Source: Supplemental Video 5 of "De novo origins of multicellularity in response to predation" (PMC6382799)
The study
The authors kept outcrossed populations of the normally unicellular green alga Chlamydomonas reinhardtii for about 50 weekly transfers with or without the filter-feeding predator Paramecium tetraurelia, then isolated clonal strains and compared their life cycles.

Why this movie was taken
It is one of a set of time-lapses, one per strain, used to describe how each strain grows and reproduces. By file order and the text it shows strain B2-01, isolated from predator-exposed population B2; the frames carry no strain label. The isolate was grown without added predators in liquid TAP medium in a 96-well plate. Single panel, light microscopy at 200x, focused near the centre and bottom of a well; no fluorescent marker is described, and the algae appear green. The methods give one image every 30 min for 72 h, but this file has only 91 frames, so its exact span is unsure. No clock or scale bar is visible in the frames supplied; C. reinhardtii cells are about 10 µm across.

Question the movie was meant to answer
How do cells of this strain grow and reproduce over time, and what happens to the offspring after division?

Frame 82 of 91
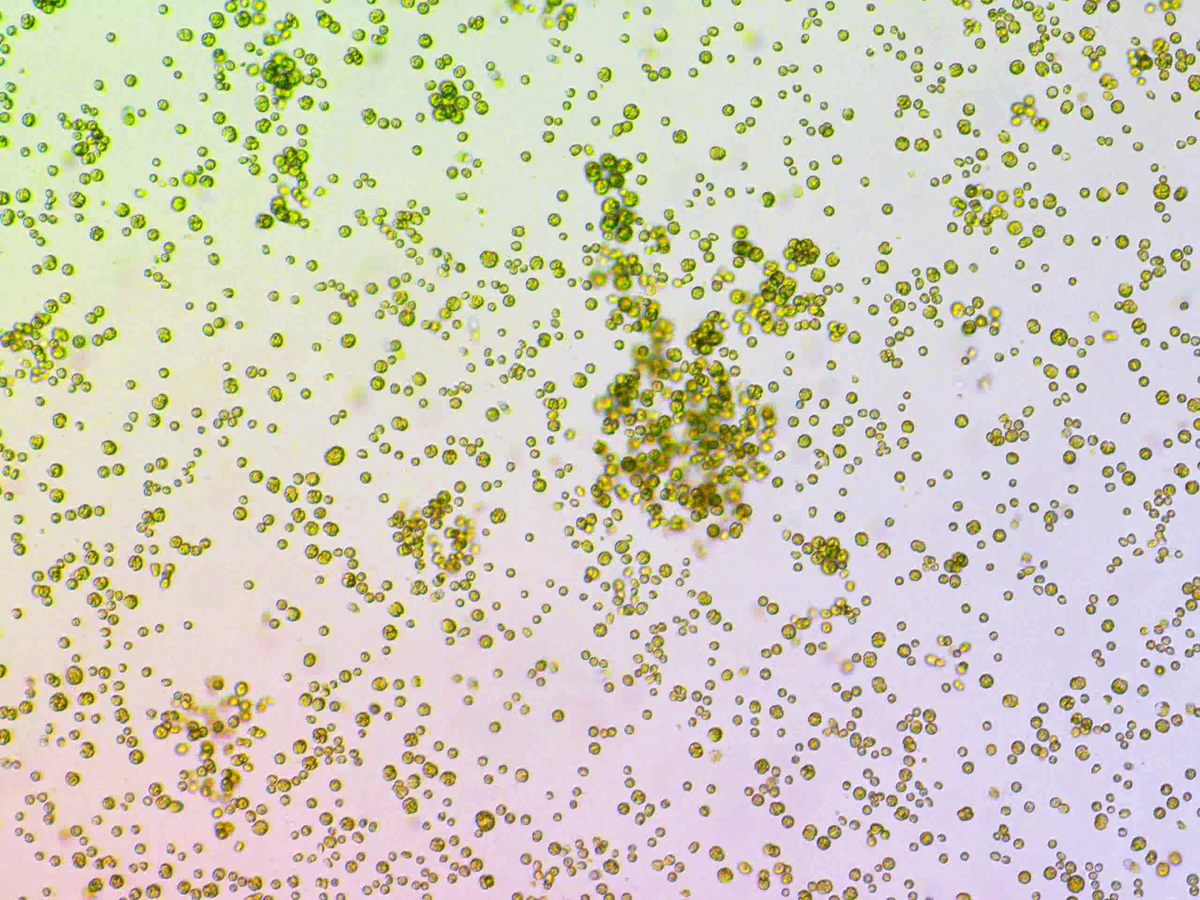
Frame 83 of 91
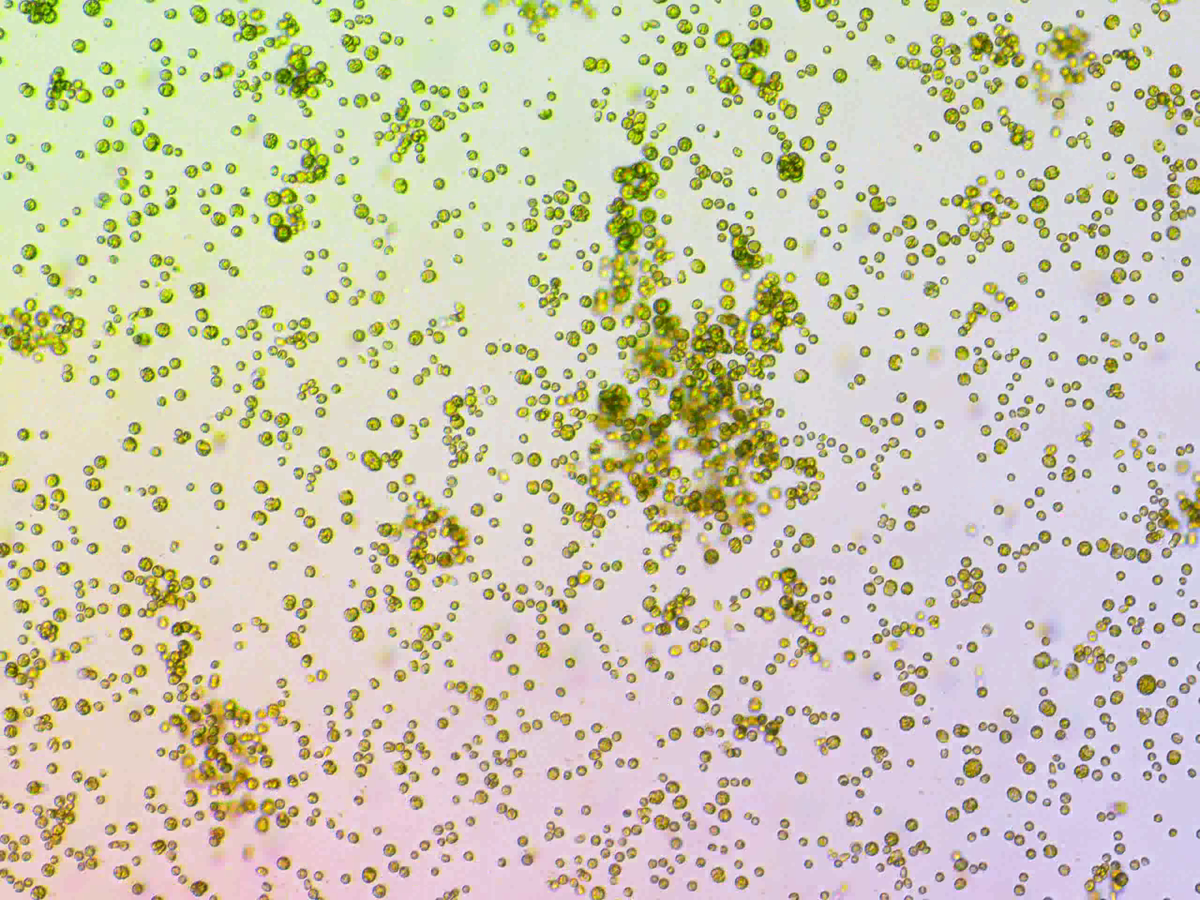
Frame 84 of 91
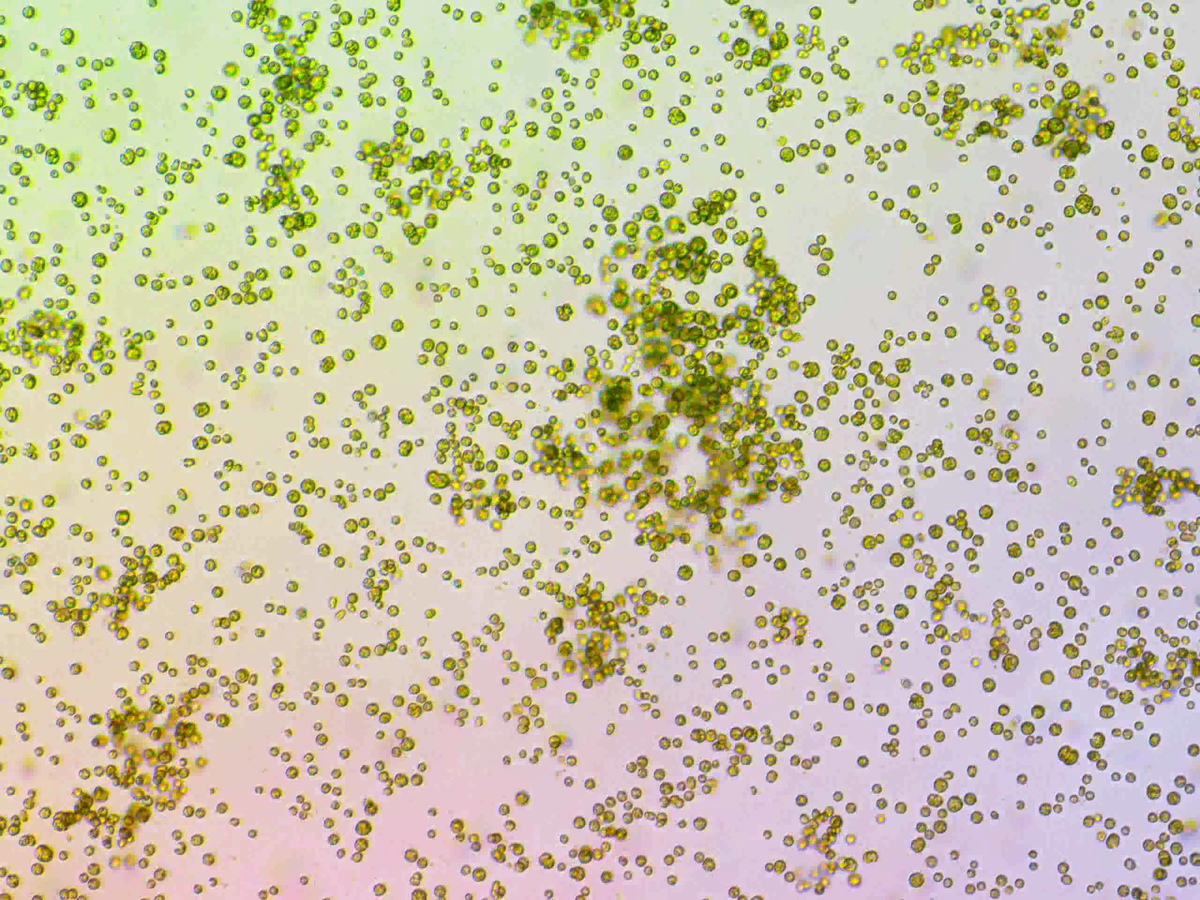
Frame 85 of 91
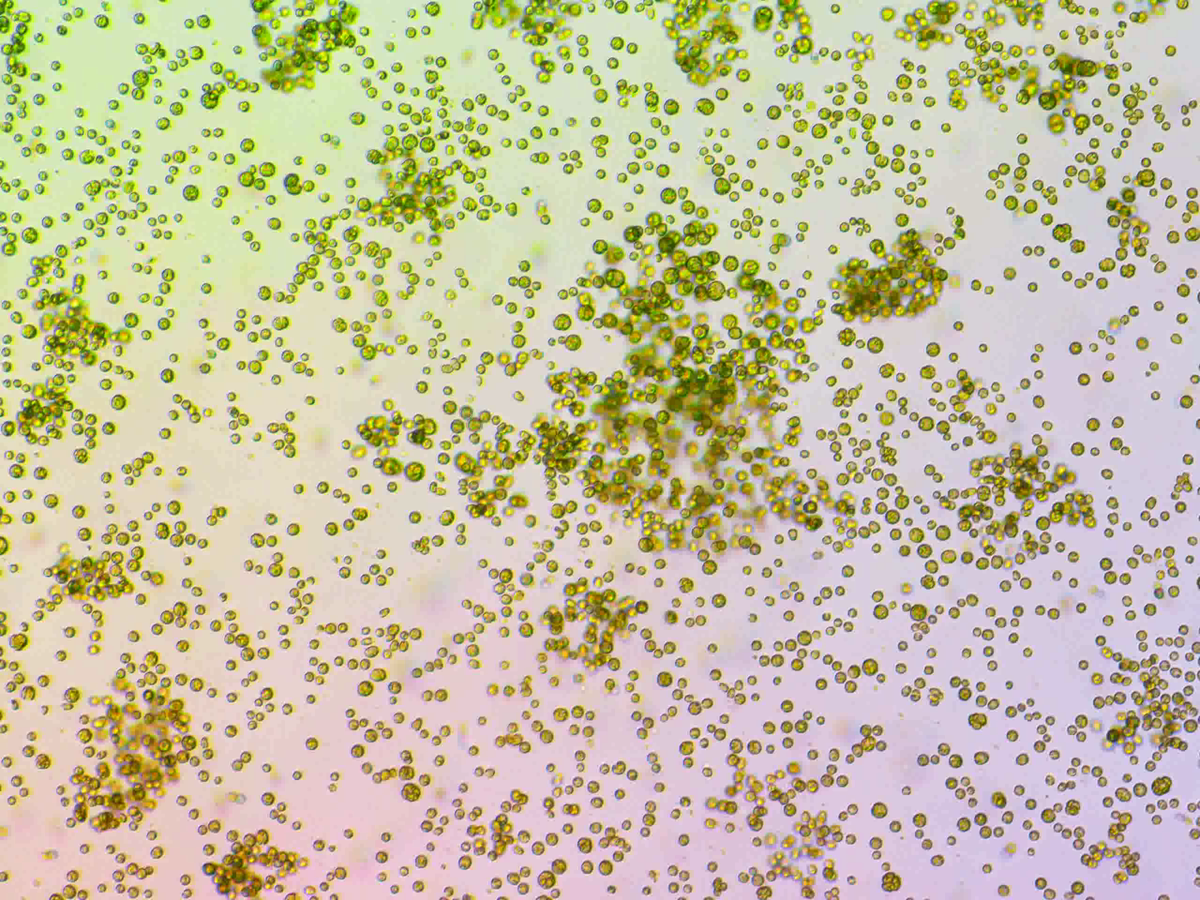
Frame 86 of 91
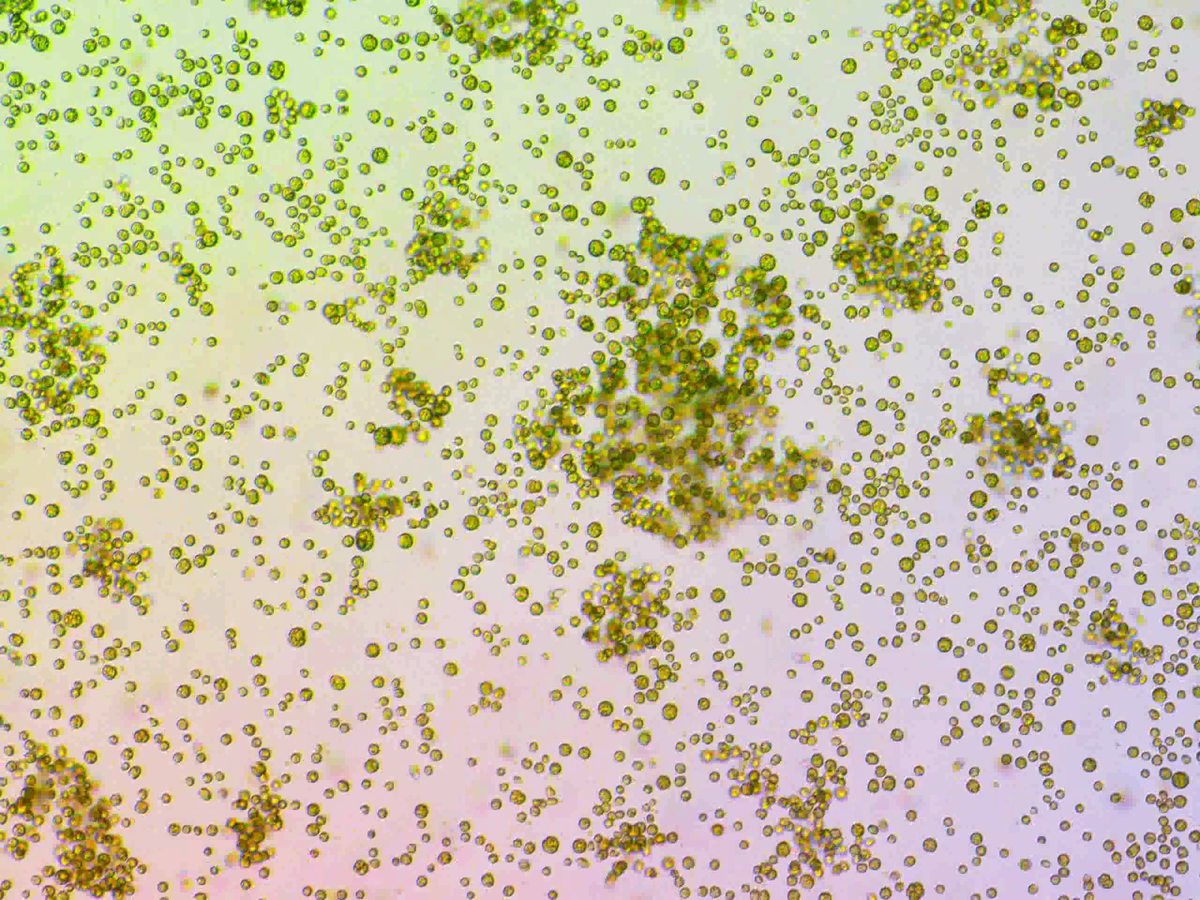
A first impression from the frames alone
Colonies fixed for about 80 frames become mobile over a few frames as the floor becomes crowded. Seen: the main colonies keep their sites through about frame 80. From frames 83-84 whole groups shift, merge, bend and appear between single frames, and in frames 90-91 different regions move in different or opposite directions. Free cells on the floor increase strongly over the same period. Established knowledge: dense suspensions of swimming Chlamydomonas can drive circulating flow (bioconvection). Inference: the population may cross a density threshold at which its own swimming stirs the well and carries clusters together, so free swimmers would help build the multicellular masses. Weakening floor adhesion, thermal convection or a disturbance of the plate could give the same onset.

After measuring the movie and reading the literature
Anchored algal clusters come loose as wells crowd
Clumps of an evolved green alga stay nearly in place for most of the movie, then shift within a few frames as single cells crowd the floor; the one other clump-forming strain with swimmers that was opened does this far earlier, the one opened strain reported to lack swimmers stays still almost to the end, and nothing here shows what moves the clumps.

The cause could not be tested: there are no fast recordings, beads, paralysed cells or replicate wells. What can be tested is whether clusters really change from nearly fixed to moving, and where.

B2-01 is an evolved Chlamydomonas strain with matrix-held clusters that also releases single swimmers. In its one movie the densest blocks move mostly 2-10 px per frame to frame 81, less than one 12.6-px cell. From frame 83 the zero-shift correlation stays below 0.55 and median steps are 14-65 px. Step lengths are less sure than the loss of match: only 1-6 of 8 blocks beat a null. The central colony mainly loosens in place until frame 89, then moves about 63 px at the last step. Loosening begins near 76. Floor coverage rises from 0.16 to 0.42 over frames 80-91.

Of the two other opened movies with lasting clusters, B5-05, which has swimmers, repeats the change: zero-shift correlation 0.98 at frame 33 and 0.44 at 35. B2-11, reported without motile propagules, stays at 0.99-1.00 from frame 45 to 85, but drops to 0.90 at 89. So the onset is seen in 2 of 2 mixed strains and not, until nearly the end, in 1 of 1 without swimmers. One well each is thin evidence, and B2-11 also differs in wall attachment and density.

A single floor-density threshold is not supported: B5-05 starts at about a third of the free-cell coverage of B2-01, and its motion is intermittent. Cluster area cannot prove merging, because crowding alone gives K1-01 and B5-06 the same area above a density of 0.55; only very dense patches differ, 13% against 1.6-2.0%. Net creep of about 0.01-0.04 µm/s fits steady bioconvective carriage poorly, but brief flows or floor friction are not excluded, and a raft arrives suddenly at 87.

My best account is swimmers pushing weakly held clusters (40%), then matrix loosening (25%) and bioconvection (20%). The source text, Fig. 2 and Fig. 4 describe retained progeny in B2-01 and trapping of swimmers in B5-05, not this onset. The nearest opened paper shows algal convection sweeping settled beads (PMC13014229). What is left is the same kind of transport, possibly, acting on the algae's own clusters. Second-scale imaging at onset with beads and paralysed cells would decide.

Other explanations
Bioconvection carrying clusters (first reader), about 20%. For: algal bioconvection rolls sweep settled beads off a floor (PMC13014229); the raft at 87 came quickly from outside. Against: net creep of 30-90 px per frame is about 0.01-0.04 µm/s if the interval is 30 min, so steady flow at usual bioconvective speeds (established knowledge) would clear the field between frames; no circulation could be mapped, but that test was too weak to exclude it. K1-01 and B5-06 at equal coverage stay even (box CV 0.14 and 0.19, against 0.41 here). Brief flows or friction-limited rafts remain possible.
Weakening adhesion or matrix loosening with age, division or depth, about 25%. For: gaps open and cells lift out of focus before the motion jump, and loosening starts near 76; B5-05 groups also open as they move. Needs no swimmers, and could act with them.
Plate or stage disturbance, about 8%. For: abrupt onset. Against: onset at 83 here and 34-35 in B5-05, nothing in B2-11 at 81-86, and 8 frames of unequal local motion. It is not known that all movies share one run, so a local jolt is not excluded.
Growth, crowding and joining misread as motion, about 7%. For: crowding alone raises the 0.55-density area as much in K1-01 and B5-06. Against: zero-shift loss and displaced blocks that beat the null.

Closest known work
PMC13014229 (opened, passages): nearest for mechanism. C. reinhardtii bioconvection rolls move large passive beads and sweep settled ones off the floor. Same: algae-driven transport of larger bodies. Differs: imposed light, minutes, beads; lateral gradients need no density threshold.
PMC6382799 (opened, source): nearest for the biology; trapping of swimmers in B5-05, retained progeny in B2-01. Left as new: the fixed-to-loose change in both strains and its timing.
PMC5790280 (opened, passages): phototaxis assay on strains from the same populations; no cluster transport in the passages read.
PMC9378696, PMC9663567 (not opened, abstract openings): algae or active particles moving colloids; flocking in simulation.
PMC9614493, PMC10179368 (not opened, abstract openings): stress aggregation or palmelloids; no motion onset in the parts seen.

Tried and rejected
Fixed-background registration for drift: correlations 0.31 to 0.00, uninformative. Right-raft and 85->86 small-group tracks: low r or search-limit jumps, not used. Circulation mapping: too few blocks above null. Whole-frame correlation: falls from about frame 50 as free cells redistribute, so it does not mark cluster onset. Area at the 0.55 density cut as proof of merging: matched by crowding in K1-01 and B5-06. Shared brightness jumps as a sign of handling: they fall at different frames in each movie. Step lengths in early B2-11: mostly blank blocks. B5-05 nulls at 28-32: values above 1, invalid. First contrast script returned nothing. Four searches found analogies but no report of this.

